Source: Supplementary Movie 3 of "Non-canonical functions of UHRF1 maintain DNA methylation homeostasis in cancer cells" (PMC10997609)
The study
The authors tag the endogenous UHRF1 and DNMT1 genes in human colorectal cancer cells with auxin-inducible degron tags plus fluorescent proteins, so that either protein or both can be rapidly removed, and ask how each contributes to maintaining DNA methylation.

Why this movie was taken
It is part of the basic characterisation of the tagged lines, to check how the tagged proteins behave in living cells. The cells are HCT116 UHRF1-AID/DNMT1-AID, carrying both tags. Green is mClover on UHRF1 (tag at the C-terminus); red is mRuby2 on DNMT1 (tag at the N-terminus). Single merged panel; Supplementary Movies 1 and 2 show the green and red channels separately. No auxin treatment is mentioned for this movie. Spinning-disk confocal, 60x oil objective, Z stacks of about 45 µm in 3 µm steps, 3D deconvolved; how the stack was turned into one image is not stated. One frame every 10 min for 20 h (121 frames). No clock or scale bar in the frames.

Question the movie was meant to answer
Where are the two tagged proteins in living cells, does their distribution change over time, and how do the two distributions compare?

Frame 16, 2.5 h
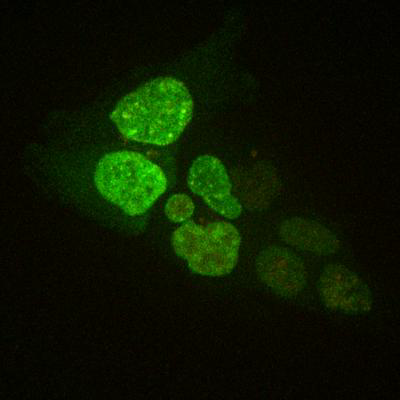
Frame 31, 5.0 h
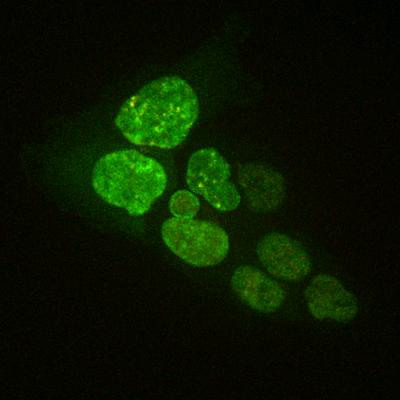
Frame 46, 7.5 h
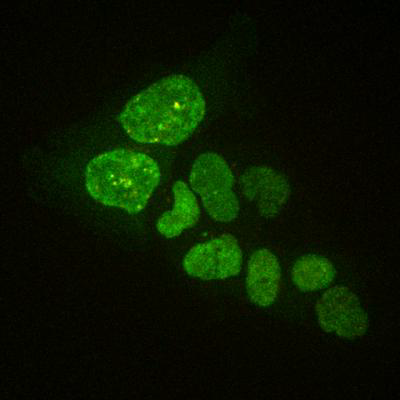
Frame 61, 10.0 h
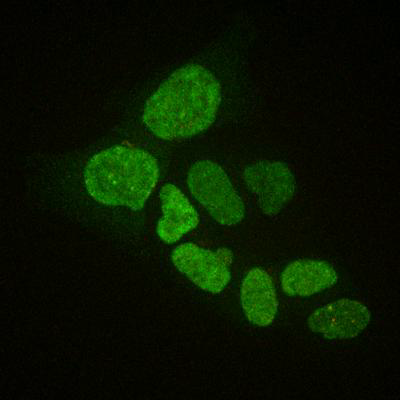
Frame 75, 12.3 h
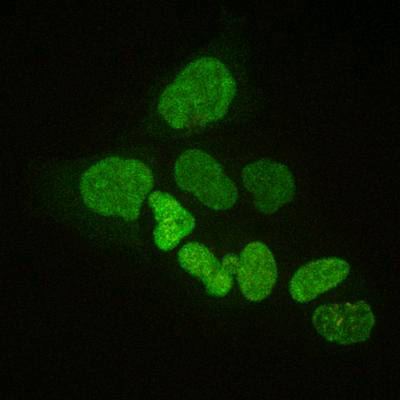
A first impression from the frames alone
DNMT1 may pattern twice, fine speckles and then coarse foci, with a long weakly patterned gap between. Seen: the three outer nuclei carry fine DNMT1 speckles by 0.8-3.2 h. The pattern is much less evident later, and coarse double-labelled foci appear only at about 9.5 h (outermost) and 15-16 h (ovals). The first daughters speckle from 10.3-11.5 h and still have no coarse foci at 20.0 h. Known: early S gives fine foci and mid-to-late S gives coarse ones, but S phase normally lasts well under the 14-18 h from speckling to switch-off in the outer nuclei. Inference: the early pattern may be a separate pre-replicative binding phase, or replication may be unusually slow in these tagged, repeatedly illuminated cells.

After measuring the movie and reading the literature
DNMT1 speckles, fades, then forms coarse foci
In three of three nuclei followed long enough in one movie, the DNA-methylation enzyme DNMT1 is finely speckled, becomes much more even for several hours, and then gathers into large foci, most simply read as one unusually long round of DNA copying, although no DNA-copying marker was imaged.

First, what cannot be settled: this movie has no PCNA, EdU or DNA-content signal, so whether DNA copying stops during the weak stage is untested. The other two movies are the same recording's channels.

What is seen: in the red-only movie two oval nuclei are even, speckle finely at about 2 and 3.3 h, lose contrast for several hours, and end with bright coarse foci; the outermost nucleus does this earlier. The first daughters speckle at 9.8 and 11.0 h, about 3.3 and 4.5 h after division, then fade, with no coarse foci by 20 h.

I scored how well the fine red pattern of one frame predicts the next after aligning on green. Control nuclei average 0.01-0.10; speckled nuclei 0.25-0.47; coarse ones about 0.6. With green regressed out, the early peak is followed by a significant decline in 5 of 5 nuclei (4 of 5 without regression; not the right oval), and by coarse foci in 3 of 3 followed long enough. The weak stage is not shown to be empty: residual texture exceeds every control mean in 3 of 5 nuclei. In the two ovals it does not, so a true gap is not excluded there.

Position gives modest help. DNMT1 is most interior at the speckle stage and its rim/centre ratio rises afterwards in 5 of 5 nuclei. But the weak-stage value (0.83-1.02) overlaps unspeckled nuclei, notably M at 0.91-0.95, so the rise may partly be a return to evenness. At the coarse stage only 3 of 6 nuclei become clearly rim-rich. UHRF1 and nuclear area rise in both ovals, but in neither measure in daughter d2.

The best explanation remains one long S phase (about 75%): fine foci at entry, dispersed small foci in the middle, coarse foci late, as PCNA does. A separate early binding phase is about 15%.

The span is at least 15.2, about 17.8 and at least 16.5 h in 3 of 3 nuclei. Pooled with G1 and post-foci times from other cells it implies a 23-28 h cycle, against about 20-21 h read by eye from the line's growth curve. Replication may be slow here; the cause, including light, is untested.

The paper says only that colocalizing foci form during S phase, and its answer to a reviewer's cell-cycle request was fixed-cell colocalisation. Stage-dependent DNMT1 recruitment is known. What is left is a small two-maximum DNMT1 time course, useful as a lead and a caution.

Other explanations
(a) Separate early binding phase, true pause, then S: about 15%. For: B and C nearly unspeckled in the gap; gap rim ratio like unspeckled M. Against: residual texture in A, d1, d2; onset timed like S entry (2 of 2 daughters); gradual rebound. Not excluded.

(b) Stress-related slowing or pause within S, possibly light-induced: compatible with the main reading; a contributor in perhaps a third of scenarios (a guess). For: long span; S-phase DNA synthesis rate can fluctuate (PMC6436092, abstract opening only). No light-dose control; mitotic timing was not measured.

(c) Detectability artefact as sole cause of the dip: about 10%. For: projection, red dimming in A and d1, smoothing of some frames. Against: red is steady or rising in B and C during the gap, and the cross-frame score is insensitive to noise.

(d) Green bleed-through making the residual gap texture: explains part; regression takes C from 0.18-0.22 to 0.08-0.10, so in C it could explain nearly all; A, d1, d2 keep 0.11-0.18.

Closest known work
Nearest opened: PMC5464964 (passages): live endogenous mRuby-PCNA in RPE-1, small foci at S onset, larger and brighter to the end of S. Same kind of readout; differs: PCNA not DNMT1, no mid-S weak stage in passages read.
PMC7060239 (opened): DNMT1 recruitment by PAF15Ub2 in early S and H3Ub2 in late S; biochemistry, no live pattern.
PMC12873607 (opened): live single-molecule DNMT1, more chromatin-bound in S, nucleoplasmic in G1; no continuous course through one S.
PMC4575159 (opened): Dnmt1 at EdU foci via RFTS; cites Schneider 2013 FRAP study, not available to me.
PMC7092589 (opened): HCT116 replication timing, no DNMT1 imaging.
PMC6436092, PMC5828336: openings only.
Left as new: a per-nucleus time course of endogenous DNMT1 texture with two maxima and a weak stage (3 of 3 nuclei), of untested cause.

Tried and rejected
First cross-frame script returned no output; replaced (18, 23). High-pass SD and SD/noise (13, 17) depend on brightness and sharpness, not used alone. The 180-degree rotation control was mostly near zero but had large excursions in coarse-focus windows (18), so was not used as a null. My first reading, that the gap's rim ratio lies above that of all unspeckled nuclei, is withdrawn: M (0.91-0.95) and B before onset (0.88) contradict it. Nuclear growth and UHRF1 rise as general S markers: rejected because d2 shows neither. Nucleus D too faint. Searches for HCT116 S length, DNMT1 degron imaging and light-induced S delay (32, 34, 35) gave no usable number.

